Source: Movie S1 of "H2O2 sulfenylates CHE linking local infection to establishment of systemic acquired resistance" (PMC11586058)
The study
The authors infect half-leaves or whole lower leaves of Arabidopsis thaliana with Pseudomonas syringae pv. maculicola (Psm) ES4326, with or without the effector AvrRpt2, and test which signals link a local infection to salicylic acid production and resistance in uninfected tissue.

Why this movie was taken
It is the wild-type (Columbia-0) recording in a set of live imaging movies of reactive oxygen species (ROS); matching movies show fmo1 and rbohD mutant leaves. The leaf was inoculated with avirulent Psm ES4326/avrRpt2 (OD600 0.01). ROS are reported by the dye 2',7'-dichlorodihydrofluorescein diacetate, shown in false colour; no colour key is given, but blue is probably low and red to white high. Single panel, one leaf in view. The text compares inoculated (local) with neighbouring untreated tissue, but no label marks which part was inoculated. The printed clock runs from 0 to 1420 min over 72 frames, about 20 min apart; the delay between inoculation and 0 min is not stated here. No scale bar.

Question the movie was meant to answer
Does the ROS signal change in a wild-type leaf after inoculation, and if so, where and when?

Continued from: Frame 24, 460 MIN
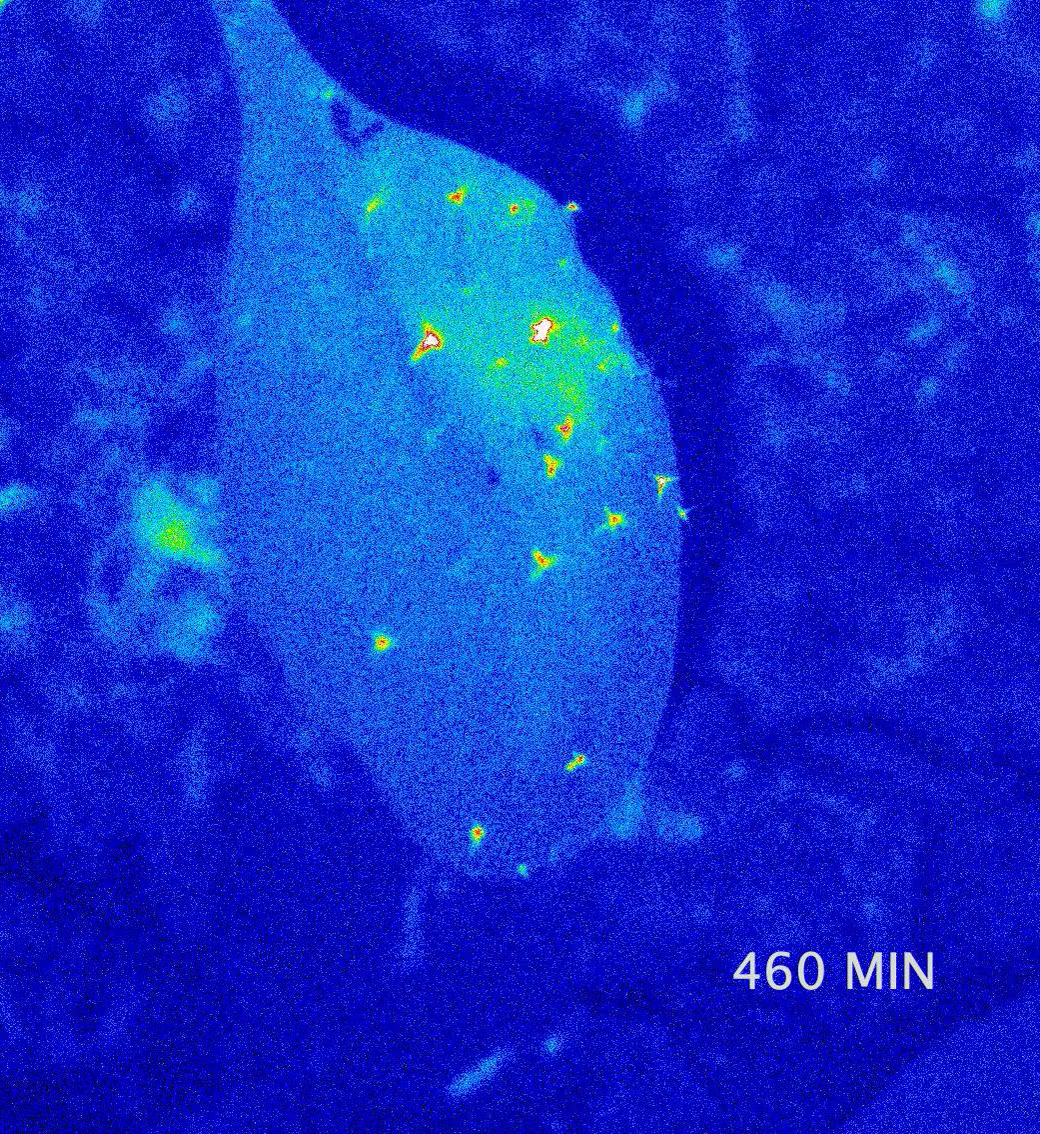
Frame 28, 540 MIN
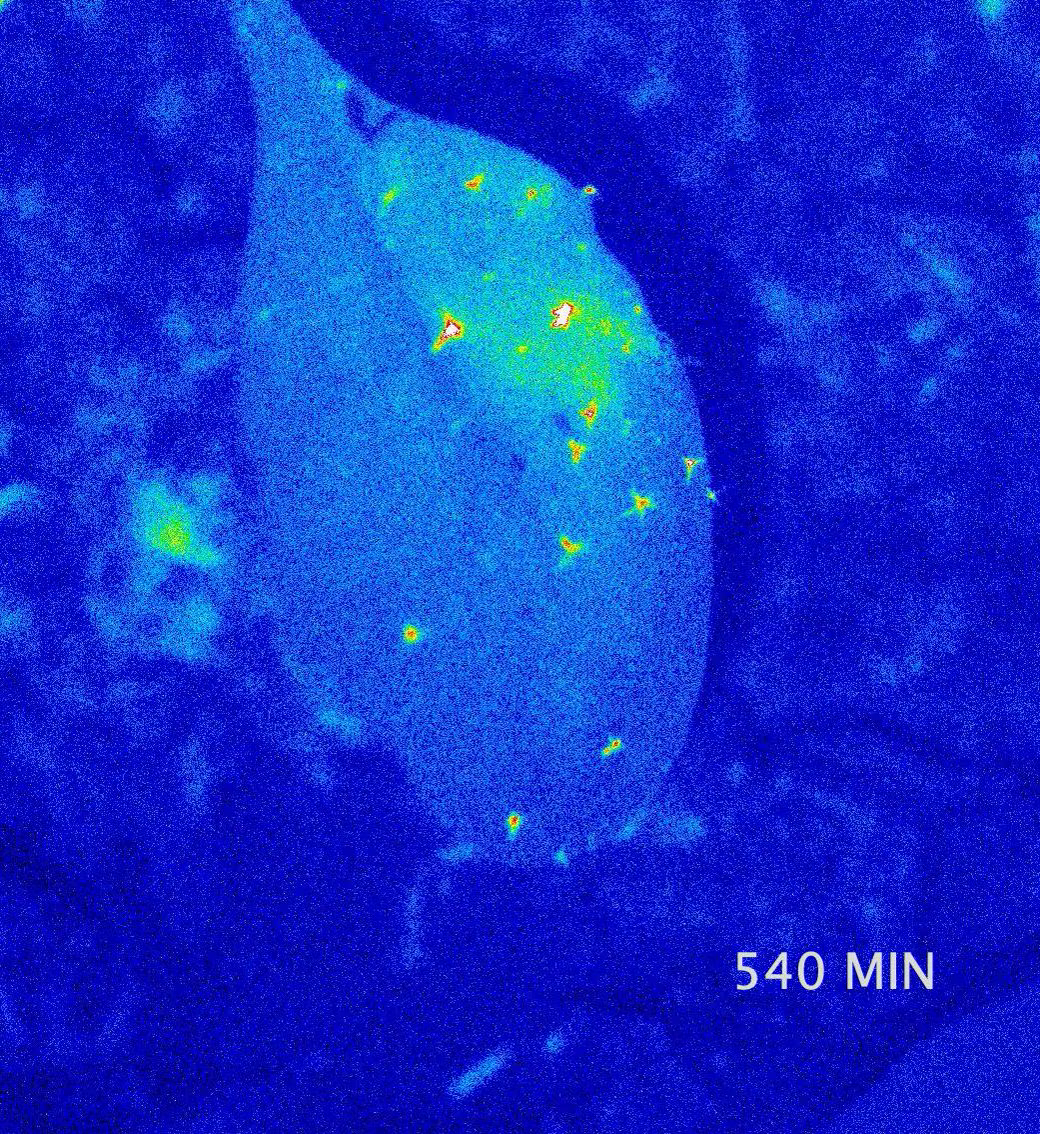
Oxidation in the responding zone has levelled off again. Mesophyll between the two large trichomes and the outer margin holds almost the same signal from 460 to 540 min. The zone fills in slightly toward the midrib-side trichome, but by little more than the frame-to-frame flicker. With a dye that retains its oxidised form, this steadiness probably means that new oxidation has slowed or is being offset by dye leakage and bleaching. It does not show that RBOHD has stopped.

The signal still ends along the midrib and the oblique distal line, and the opposite half and tip gain no focus or front, so a spreading ROS response remains unsupported.

The leaf moves in a short burst: more than half of its displacement comes in the first 20 min, after a near standstill at about 440 min, and each later step is smaller. A jump followed by settling is unlike steady growth or a smooth circadian swing; the blade may have slipped free of something it was resting on. Trichome spacing in the zone is unchanged, so there is no visible collapse.

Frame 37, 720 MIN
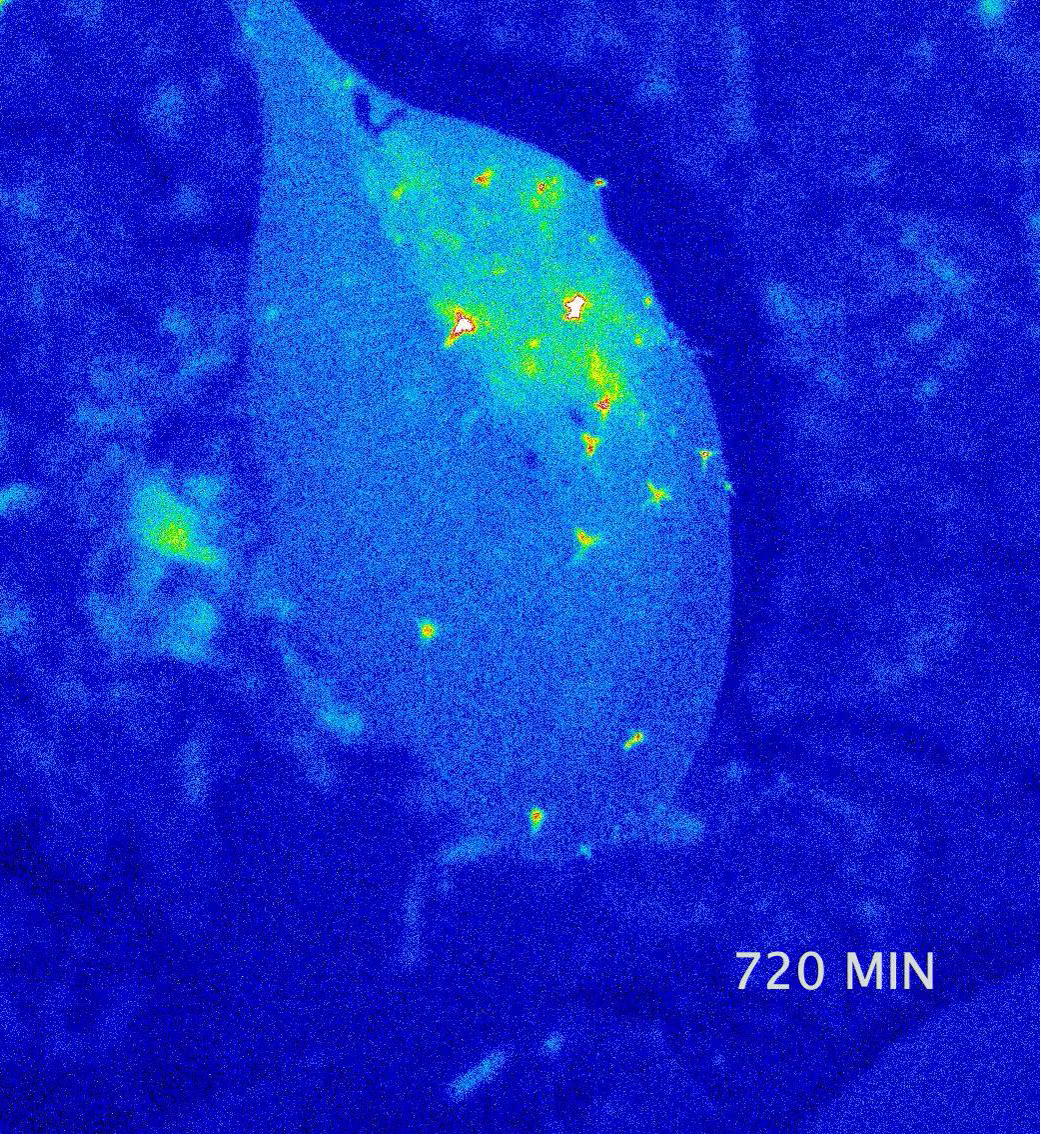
Mesophyll in the responding zone has resumed oxidation, which is now patchier and reaches further toward the leaf base. The gain is slight until about 640 min, then clearer to 720 min. It is strongest in clusters between the largest trichome and the next one toward the tip, around the midrib-side trichome, and in new small patches in the basal part of the same half. That basal tissue was already moderately raised, so it probably belongs to the inoculated area and is responding later or more weakly, rather than receiving a travelling signal. Patchiness would fit uneven bacterial loads, or small groups of cells starting a hypersensitive response, but uneven dye uptake could contribute.

The midrib edge sharpens as signal builds on one side only, while the opposite half and tip gain no focus or front. The leaf still swings slowly the same way. The large trichomes keep their spacing, so stronger oxidation is not explained by shrinkage, and macroscopic collapse is still not visible.

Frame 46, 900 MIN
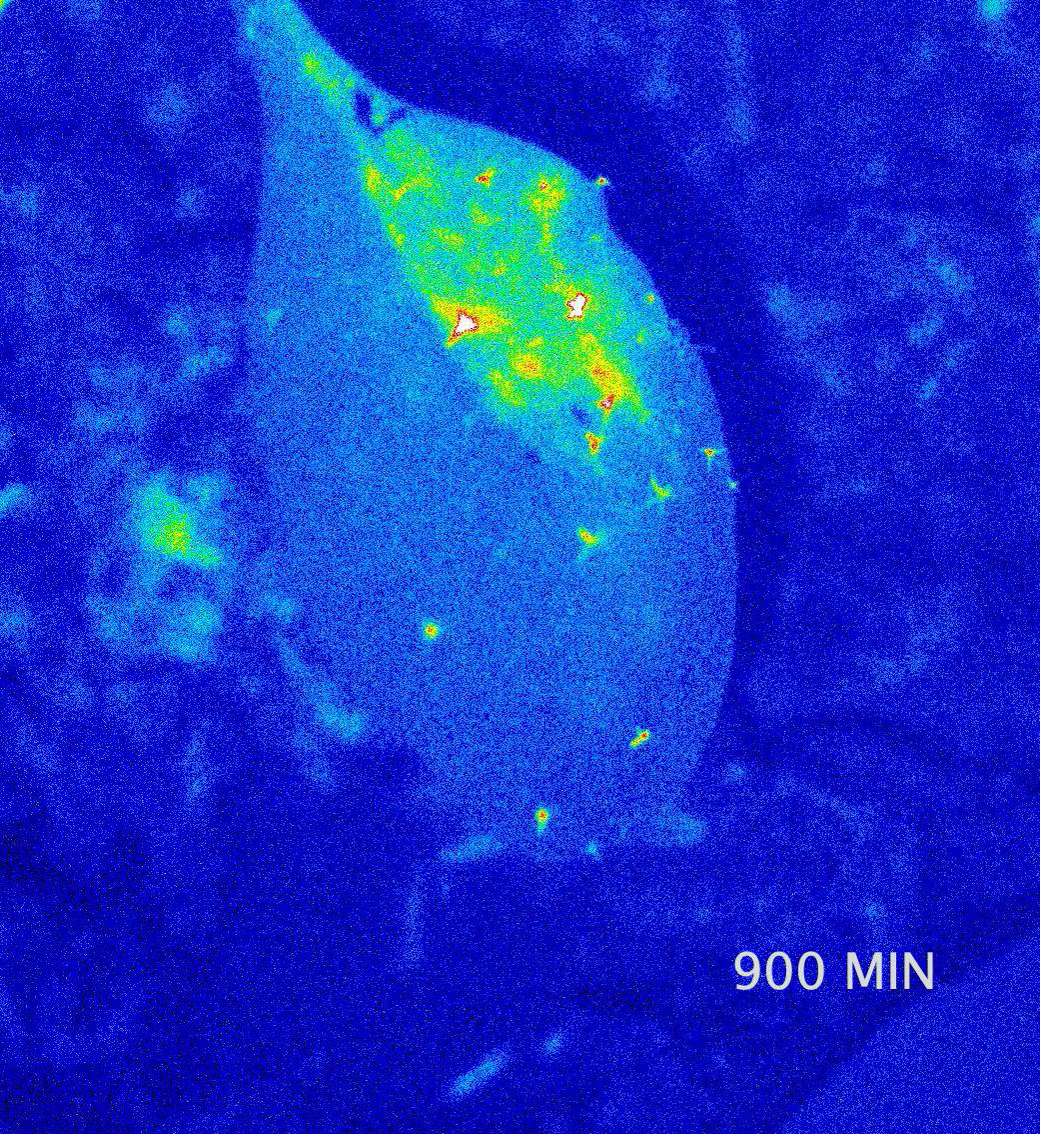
Mesophyll across the responding half is entering its strongest oxidation so far, and the cell patches seen at 720 min grow and begin to merge. The rise is gradual throughout and clearest from about 800 min: around the two large trichomes, toward the leaf base and in a band lining the midrib. Because existing foci intensify together, many cells are probably increasing RBOHD-dependent ROS production in place, perhaps with some dying cells adding to the dye oxidation, rather than passing on a single wave.

Two edges are less fixed than before. Signal appears in the petiole on the same side, clearly by 880 min, and creeps slightly past the oblique distal line. This could be short-range spread or a later response in lightly inoculated tissue; the petiole signal might also be dye carried in the vasculature. The midrib remains a sharp limit, and the opposite half and tip stay low. Trichome spacing is almost unchanged, so there is still no visible collapse.

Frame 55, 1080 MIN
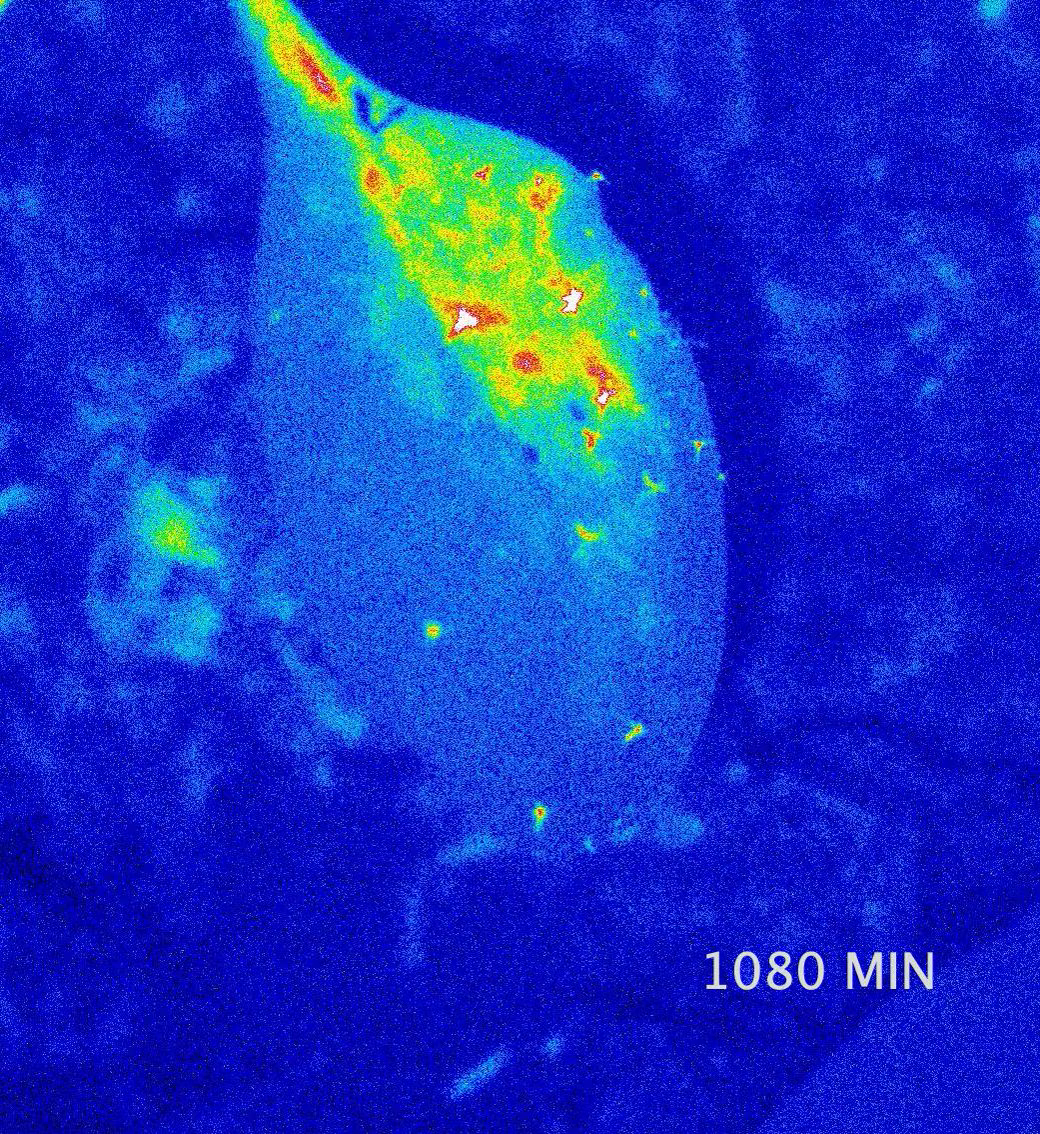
Oxidation is now strengthening beyond the original zone, with the first convincing rise across the midrib. A diffuse, weak patch appears in the opposite half beside the midrib-side large trichome, hinted at by about 960 min and clear from 1000 to 1080 min. Its proximity and delay fit a signal from responding cells inducing ROS production in neighbouring, probably uninoculated mesophyll, although dye or bacterial leakage could look similar. The midrib therefore no longer acts as a complete limit. Over the same period signal also rises weakly past the oblique distal line, around the next trichomes toward the tip, so the zone is loosening on two sides at once.

Foci in the responding half intensify and merge, consistent with continuing RBOHD-dependent oxidation plus, probably, contributions from dying cells. The petiole brightens faster, especially after 1000 min, and joins the band lining the midrib. This may be vascular-associated ROS or transported dye; the frames do not show SAR cargo moving.

The outer margin and its trichomes draw slightly inward, mostly after 1020 min. Early water loss or renewed curling could explain this, but it is too small to establish collapse or account for the oxidation.

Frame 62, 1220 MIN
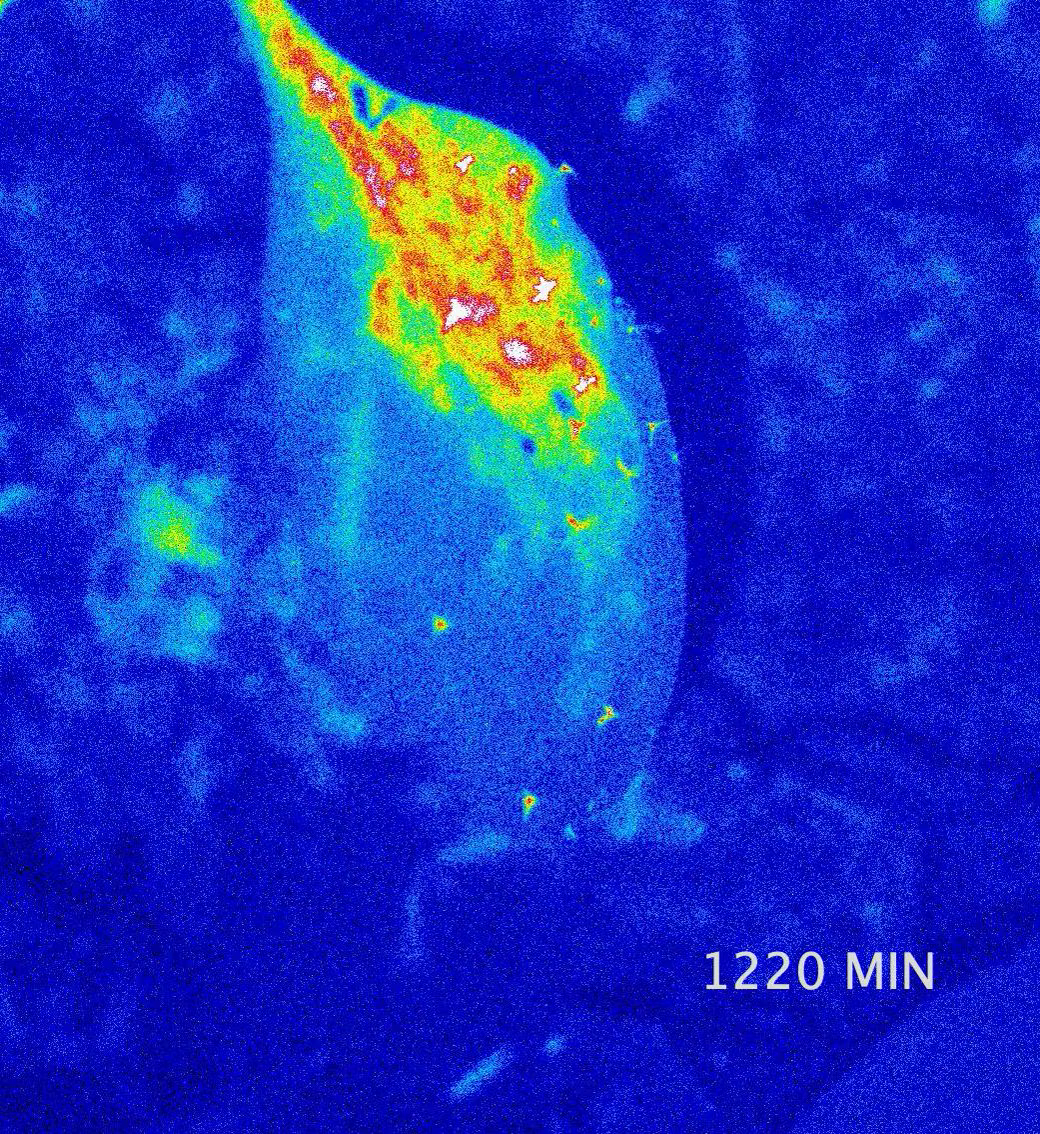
Oxidation is now strong on both sides of the midrib. The weak patch in the opposite half rises sharply after 1120 min and approaches the level of the responding half by 1220 min. Its far edge brightens before the tissue nearer the midrib, so spread by simple diffusion through the mesophyll fits poorly. This far edge is a narrow strip that joins the bright midrib band at its basal end, as a lateral vein would. Cells along it may be making their own ROS, perhaps relayed through RBOHD, but dye or bacteria carried along that vein would give the same order. A smaller patch also appears near the base of the opposite half, already clear at 1120 min. A faint lengthwise band develops farther out from about 1160 min and could be a vein or a fold.

The petiole rises until about 1160 min and then levels off, while the midrib band keeps intensifying. Strand-like signal strengthens past the oblique distal line, suggesting vein-associated responses or dye transport. Most of the distal blade remains low.

The responding half now clearly narrows: its margin moves inward and its two large trichomes approach each other. Water loss with incipient hypersensitive collapse, or curling, could cause this. Crowding adds some brightness, but cannot explain the new patches across the midrib.

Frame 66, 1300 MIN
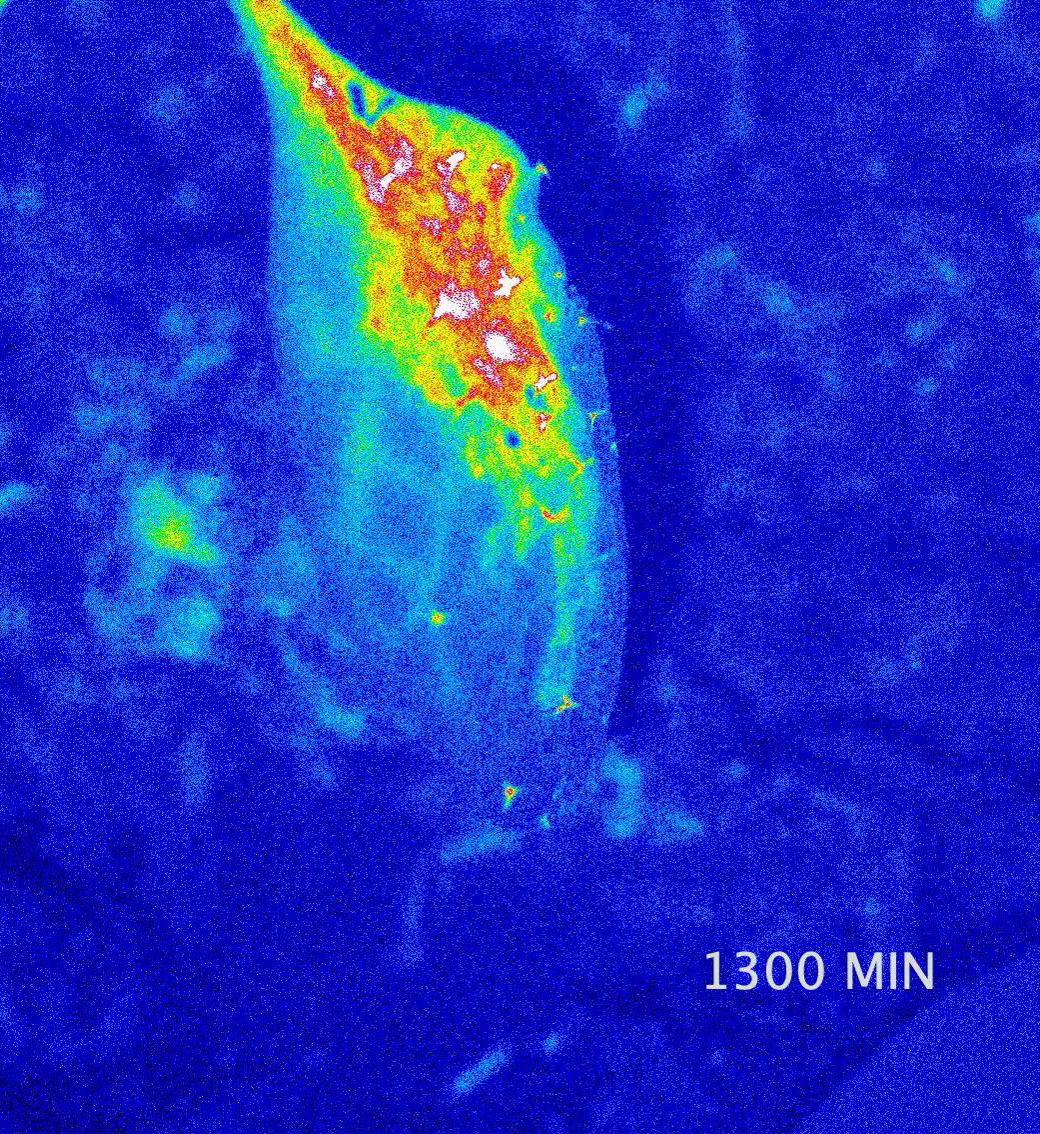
Oxidation is now advancing toward the tip, past the oblique line that confined it for most of the recording. Strand-like patches beyond that line strengthen at every step. They link into a narrow band that runs alongside the outer margin to the next distal trichome, clear by 1260 min and strongest at 1300. This order suggests that ROS production is spreading along or beside a vein, although transported dye or bacteria could follow the same path. A faint net also emerges across the distal blade, making the earlier lengthwise band in the opposite half more likely a vein than a fold. The rest of the opposite half rises only slightly and diffusely.

The responding half intensifies, its hottest clusters reaching the top of the display range, while it narrows faster after 1260 min. Its large trichomes close up and its margin pulls in, as water loss from hypersensitive death or inward curling would produce. Crowding now inflates some of the gain, but the distal strands were brightening before the fastest narrowing.

